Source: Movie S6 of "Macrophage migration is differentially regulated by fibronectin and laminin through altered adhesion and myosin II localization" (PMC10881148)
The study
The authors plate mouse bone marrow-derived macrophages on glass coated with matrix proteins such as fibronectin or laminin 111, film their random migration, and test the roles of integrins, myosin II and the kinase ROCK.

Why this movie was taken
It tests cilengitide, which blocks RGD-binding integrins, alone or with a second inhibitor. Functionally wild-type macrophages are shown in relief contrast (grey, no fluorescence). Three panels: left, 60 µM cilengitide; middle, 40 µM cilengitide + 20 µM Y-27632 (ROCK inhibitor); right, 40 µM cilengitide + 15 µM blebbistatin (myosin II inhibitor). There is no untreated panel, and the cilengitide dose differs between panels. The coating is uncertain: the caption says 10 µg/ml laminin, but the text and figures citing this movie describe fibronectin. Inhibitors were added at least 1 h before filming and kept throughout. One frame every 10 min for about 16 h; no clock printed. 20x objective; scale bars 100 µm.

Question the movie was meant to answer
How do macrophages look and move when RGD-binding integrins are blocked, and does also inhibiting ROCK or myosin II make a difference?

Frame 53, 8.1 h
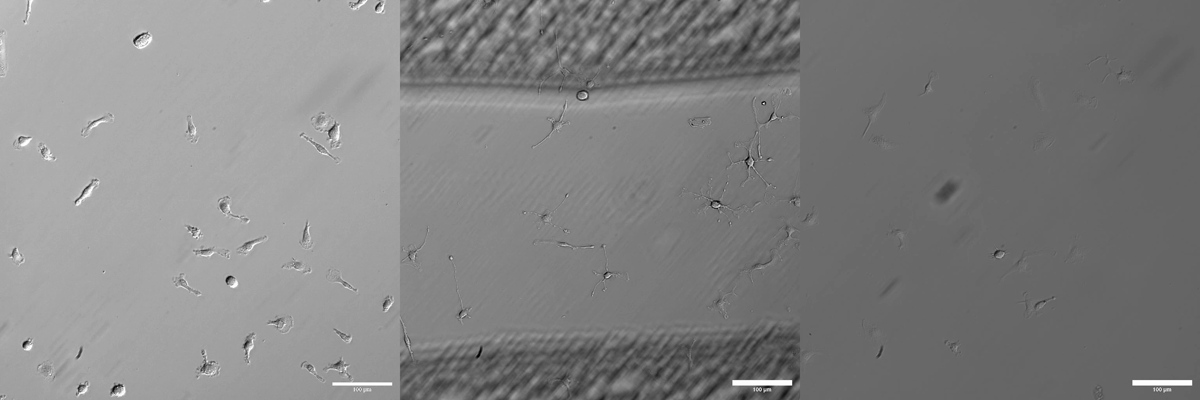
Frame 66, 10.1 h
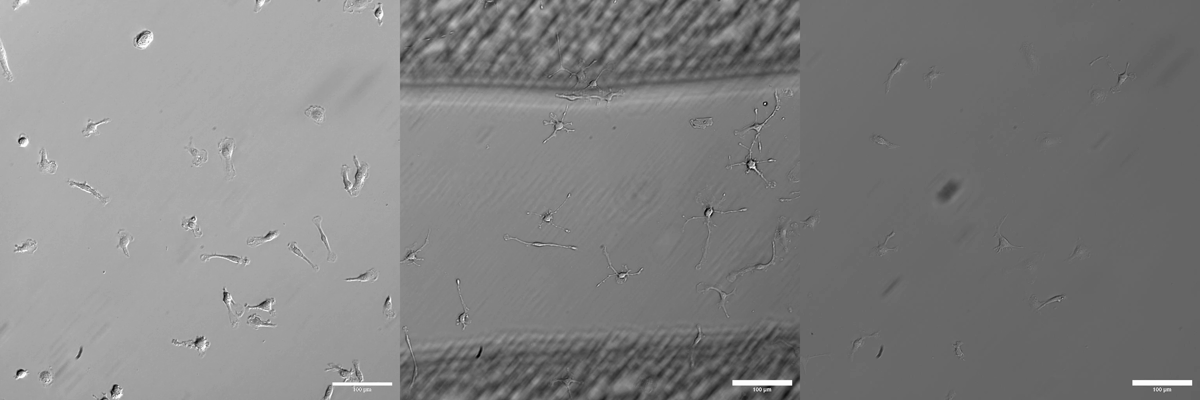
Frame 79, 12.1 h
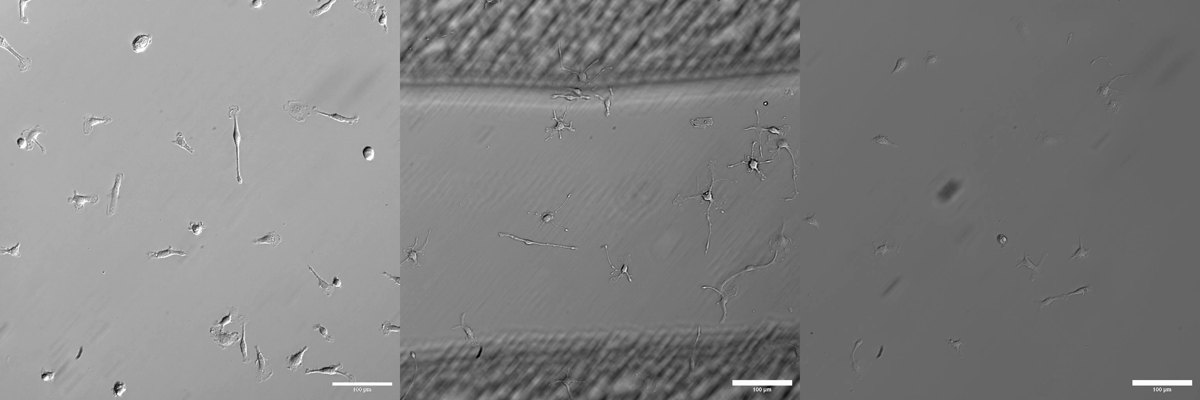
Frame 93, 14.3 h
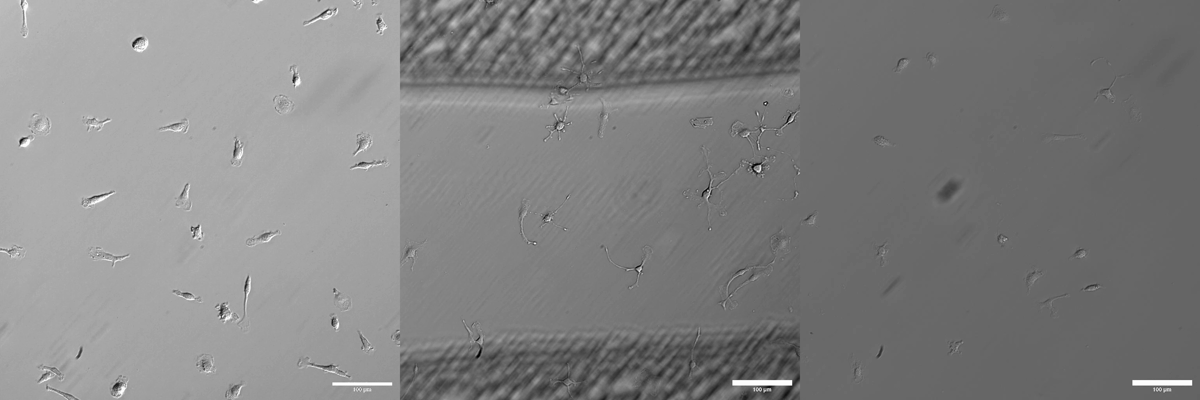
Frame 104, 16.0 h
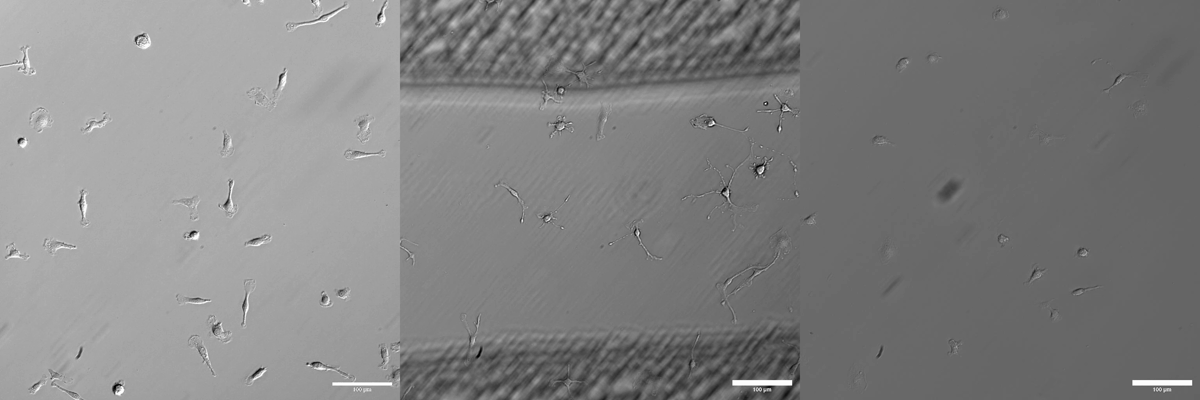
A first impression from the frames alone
A ROCK-inhibited macrophage migrates to a fixed particle and stops on it. Most star-shaped neighbours stay put, but this cell advances behind one broad fan from about 13.7 h. Its fan reaches the object at about 14.6-15.1 h, and its body parks against it from about 15.5 to 16.0 h, after roughly 80 µm of travel (my estimate from the scale bar). The object barely moves all movie, so the cell came to it. The notes mention slow polarisation but not the target. Macrophages engage surfaces too large to engulf through β2 integrins and other receptors that cilengitide should not block. A particle or its adsorbed protein could therefore have given this cell a dominant front that low ROCK activity otherwise denies it. A chance encounter is a real alternative, since this is one cell.

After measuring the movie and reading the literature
A wandering macrophage reaches debris and settles on it
One drug-treated macrophage that was already crawling met a fixed piece of debris, moved its body onto it and stayed for the last 40-50 minutes of the film; a cell without inhibitors in another movie also held on to debris, so this may be a chance meeting followed by ordinary attachment.

In the middle panel macrophages are given cilengitide and Y-27632. Near the top right lies a plate about 42 by 19 µm on the glass: it drifts with the sample while true optical dust does not, and the other panels have nothing there. Late in the film 1 macrophage travels 95 µm in about 2.3 h and ends on it. A lobe or thin process touches at frame 96, a fan covers part of the object at 98, and the body follows at 99-100 and is still there at the end. The observation holds.

The interpretation is not supported. The cell did not gain its front from the object. It entered from the right edge at frames 66-68 already behind a broad fan, became multipolar near its neighbours, then left leftward. One frame after first touch a fan still pointed away. Nor was such travel unique: 1 of 11 other tracks covers 98 µm in the same time and 3 more cover 65-66 µm, with no object, although 7 of 11 never exceed 40 µm. The paper reports that Y-27632 returns persistence to wild-type levels in cilengitide.

Was the meeting chance? The evidence is mixed. All 9 steps to frame 99 point within 40° of the object. Random walks come within fan reach (20-30 µm) in 3-7% of runs, but within 10 µm in only 1.4%. Of comparable empty sites, 8-9% are first visited late, and only 2% are held in all last five frames. The three steps after touch are fast and well aligned. I therefore favour a chance fan touch followed by contact that draws the body in, at about 70%. Attraction from afar is not excluded, and one event chosen afterwards cannot establish it.

The most useful comparison is Movie S5 right, without inhibitors. There, a cell at a lens-shaped object moves off on a tether and returns between frames 27 and 37, and a cell is at the object in later sampled frames. Whether it is one cell throughout was not tracked. In S4 left a cell sits on a particle in 16 of 16 sampled frames. So staying on debris does not need this drug pair in the examples seen, but these were picked by eye and give no rate.

Figure 8A shows the same object at early frames without comment. Contact-driven extension and migration along a large target is published for opsonised needles. Receptors and mechanism are untested. I score this a real, single, mostly ordinary event.

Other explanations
1. Attraction from a distance (about 12%). For: 9 of 9 aligned steps, and walk frequencies of 1-7%. Against: n = 1, chosen after the fact; heading already leftward; a fan points away one frame after touch; the star and lower neighbour stay near for hours without going there.

2. First reader's reading: the particle supplies a dominant front that low ROCK activity denies (about 5%). For: three aligned, fast steps just after touch. Against: a broad front and most of the travel precede contact; 4 of 11 other tracks travel 65-98 µm without an object; the paper reports wild-type persistence with cilengitide + Y-27632. There is no Y-27632-free cilengitide cell on an object to compare.

3. The stop is just the slowness of cells in this panel (about 13%). For: star and c148 have median steps of 2.1-2.4 µm/10 min with no object; random sites visited late are held to the end in about 23% (2% of 9%). Against: the halt coincides with spreading on the object.

4. Optical artefact: excluded.

β2 integrin: cannot tell, nothing is labelled.

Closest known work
PMC13117700 (passages opened), nearest: J774 macrophages touched by opsonised microneedles extend membrane along them and migrate toward them; movement ends shortly after extension in 15 of 16 cells. Same: contact with a large object, extension, body follows, stop. Differs: opsonised manipulated needle, no ROCK inhibitor or cilengitide, time scale of minutes. Left as new here: only that 1 cell did something similar on unknown debris with both drugs present.

PMC3305454 (passages opened): macrophages wander, then home onto Candida from over 15 µm; hyphae over 20 µm met side-on are hard to ingest. Differs: fungus, many cells, no inhibitors.

PMC10881148 (source, opened): event not described in the parts read.

PMC12998087 (abstract opening only): long fibres and frustrated phagocytosis. Not opened.

PMC5040258 (abstract opening only): a ROCK inhibitor in macrophage phagocytosis and efferocytosis. Not opened.

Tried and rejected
Optical dust: rejected; an early 'dust' template actually sat on sample texture, so the real dust mark was used in a check. The automatic track jumped to a neighbour before frame 82; only 82-104 is used, earlier positions were read by eye. Other automatic tracks may contain swaps between bodies and process tips, including the 98 µm one. The walk simulation pools this cell's own steps, approach included, and starts at frame 89; its 'reach 0' result (0%) is invalid because the test could never be true, and is discarded. Its 34-step results (7% within 10 µm, 12% within 20 µm, 19% within 30 µm) use more time than the approach took. The site null counts process tips and is not matched for distance to cells. Other objects in the left and right panels were not surveyed. My first draft said ten aligned steps; the count to frame 99 is nine.

